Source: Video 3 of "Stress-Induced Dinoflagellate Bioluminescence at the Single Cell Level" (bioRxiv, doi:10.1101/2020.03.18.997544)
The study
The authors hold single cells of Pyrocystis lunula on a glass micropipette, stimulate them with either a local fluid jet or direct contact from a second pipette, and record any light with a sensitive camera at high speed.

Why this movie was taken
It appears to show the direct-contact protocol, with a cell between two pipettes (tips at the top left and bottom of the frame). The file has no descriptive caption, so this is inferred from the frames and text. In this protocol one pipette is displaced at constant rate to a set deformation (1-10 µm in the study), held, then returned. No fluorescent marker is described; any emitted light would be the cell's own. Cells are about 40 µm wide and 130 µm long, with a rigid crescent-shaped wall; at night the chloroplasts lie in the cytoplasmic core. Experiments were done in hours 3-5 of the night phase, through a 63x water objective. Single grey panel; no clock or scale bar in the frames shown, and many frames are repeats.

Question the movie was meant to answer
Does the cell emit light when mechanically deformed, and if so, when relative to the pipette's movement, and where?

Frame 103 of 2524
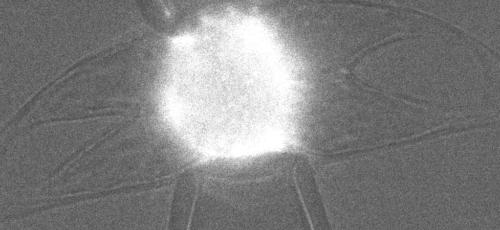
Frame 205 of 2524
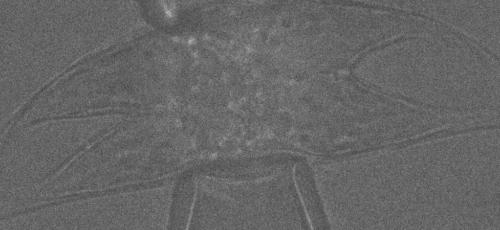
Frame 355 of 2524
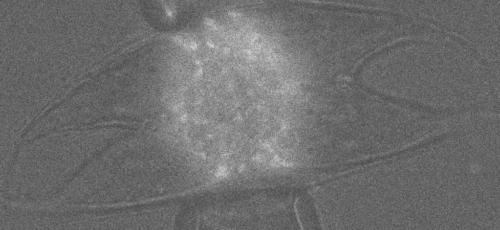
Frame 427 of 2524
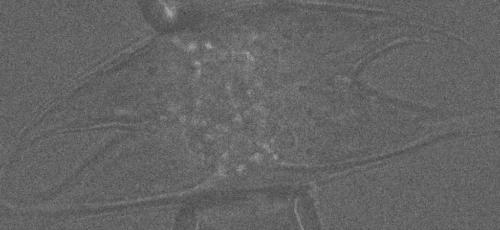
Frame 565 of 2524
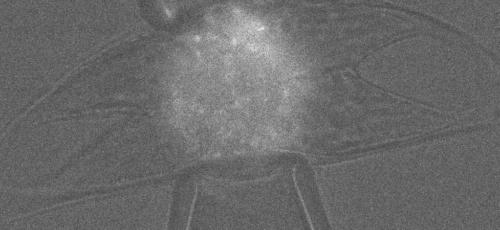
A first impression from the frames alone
Loading onset slides later through the stroke each cycle until the flash disappears, as if a deformation threshold rises past the available stroke. Frames, as measured in the notes: loading onset falls at about a third, two thirds and nine tenths of the stroke, then just after its end. The next stroke is dark. Release onset slides only from about 30 to 50 percent. The ordered drift means the cell's failure at the fifth squeeze continues a trend and is not an isolated miss. Inference: a threshold rising through adaptation of mechanosensors, incomplete recovery of vacuolar excitability, or looser mechanical coupling between pipette, wall and protoplast would all do this. A lengthening delay between stimulus and light is an alternative, as is slower rise of a weaker flash.

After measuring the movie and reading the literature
Squeeze flash comes later, then fails; release doesn't
In one dinoflagellate squeezed six times by the same pipette stroke, the squeeze flash started later over the first three squeezes, just after the stroke on the fourth, and was absent on the last two, while all six releases still gave prompt though fading light.

First, what is missing: one cell, six squeezes, no repeat in the other two movies, and no deeper stroke, faster stroke or longer rest after failure. A rising threshold can be measured here only against pipette travel, and its cause is untested.

A Pyrocystis cell held between two pipettes is squeezed and released about once a second (time base inferred) by a constant stroke. Four of six squeezes flash. They begin 4.7, 16.3, 25.0 and 27.1 file frames after movement starts, or 0.18, 0.65, 0.96 and 1.09 of the stroke. Samples are 5 frames apart, so three onsets are clearly ordered and the fourth is not separable from the third. The last two squeezes are dark.

All six releases give light. Comparing images before and after fading within the same hold, when nothing moves, the last two releases show patchy local light, in the sixth a single spot, while the last two squeezes show none. Release onset stays early: about 5-10 frames after movement, and about 6-9 at 10% of each flash's own peak for the first four. At a fixed light level releases drift by about 5 frames, against 22 for squeezes. Empty luciferin stores, weak signal or generally slow flash machinery therefore cannot alone account for late and missing squeeze flashes.

The squeeze itself changes inside the cell. After each release the protoplast returns less far, and a clear band widens beside the pipette-held wall. Core movement per squeeze falls from 17 to 11 px. A fold inside the cell moves less (18.3 to 9.1 px), more slowly, and later in the stroke. From first to fourth squeeze this internal delay is 0.26 of the stroke, against 0.91 for the light, so simple slack does not cover the whole shift. But fold travel at light onset, allowing a 3-frame lag, goes 1.5, 8.3, 11.3, 10.8 px: it stops rising at the third squeeze. The dark squeezes deliver only 9.7 and 9.1 px. Failure could thus be mechanical with a fixed requirement, and the idea that a threshold climbs past the available stroke is only partly supported. Because the fourth flash starts just after movement ends, a lag is needed too; 15-22 ms is known in Lingulodinium.

The paper reports fading flashes, suggests luciferin exhaustion and says squeeze light generally implies release light. Its repeated-stimulus plot shows unexplained missing beats without a pipette trace, and its supplement aligns flashes to their start, hiding delay. Desensitisation to flow is already named for another dinoflagellate (cited title only). The squeeze-release difference in onset was not found in the open literature searched.

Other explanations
1. Mechanical transmission alone: protoplast shrinkage or wall creep leaving slack (30%). For: falling travel and speed, later internal motion, widening clear band; fully adequate for L5-L6. Against: explains 0.26 of the 0.91-stroke L1-L4 shift; needs extra rate dependence for the rest.

2. Loading latency lengthens without a threshold change (20%). For: L4 begins just after movement stops, which an instantaneous deformation threshold alone cannot give. Against: release latency nearly constant in the same cell. It cannot be separated from threshold without changing stroke speed.

3. Detection limit or slower rise of weak flashes (<5%). Against: peak-normalised onset shifts equally; R4 is dimmer than L4 yet prompt. It does explain most of the release drift.

4. Luciferin exhaustion alone (<5% for timing and failure). Against: light at R5 and R6 after dark L5 and L6. It may explain falling peaks.

5. Incomplete recovery between strokes (15-20% as the cell-side cause). Similar intervals precede squeezes and releases, so a uniform deficit should delay both; still possible if squeezing is the weaker stimulus.

6. Stroke, splice or timing artefact (<3%): stroke constant, no repeated samples.

Percentages overlap: rivals 1, 2 and 5 can act together.

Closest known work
NEAREST OPENED: the source preprint 10.1101/2020.03.18.997544. Same recording type; it gives fading flashes, missed beats (Fig. 3a), and dependence on depth and rate. Left as new: squeeze onset moving later within a fixed stroke, dark squeezes each followed by release light, and the loss of internal travel.
- PMC5298346 (opened at passages): latency 15-22 ms in Lingulodinium; no repeated-stimulus threshold.
- PMC7084563 (opened at passages): P. lunula review; mechanical trigger and action potential; no cycle-by-cycle threshold in the passages.
- PMC13103706 (opened at passages): cites von Dassow, Bearon & Latz 2005, whose title names 'tuning of sensitivity and the role of desensitization' in L. polyedrum under flow. Not opened; the nearest concept, and it makes plain desensitisation not new.
- PMC12486207, PMC11177854 (search openings only): first-flash kinetics.
Seven searches of open literature found no onset-phase drift under repeated indentation; older paywalled physiology was not reachable.

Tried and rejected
- Full-tip pipette template ran out of range; right-arm template used. A few mid-stroke mismatches remain (1136, 1991).
- Right-wall tracking on releases unreliable, not used.
- Release drift of 30 to 50%: reduced to a brightness effect by peak normalisation.
- A steady threshold rise through L5: withdrawn. Interior travel at onset does not rise after L3.
- R6 as a whole-core flash: withdrawn. It is one local decaying patch at the core's right edge.
- Hidden weak L5/L6 flash: none in the same-position comparison that finds L4, R4, R5 and R6.
- My earlier 'at most a third' for slack: replaced by the direct measure, 0.26 of the 0.91-stroke shift.

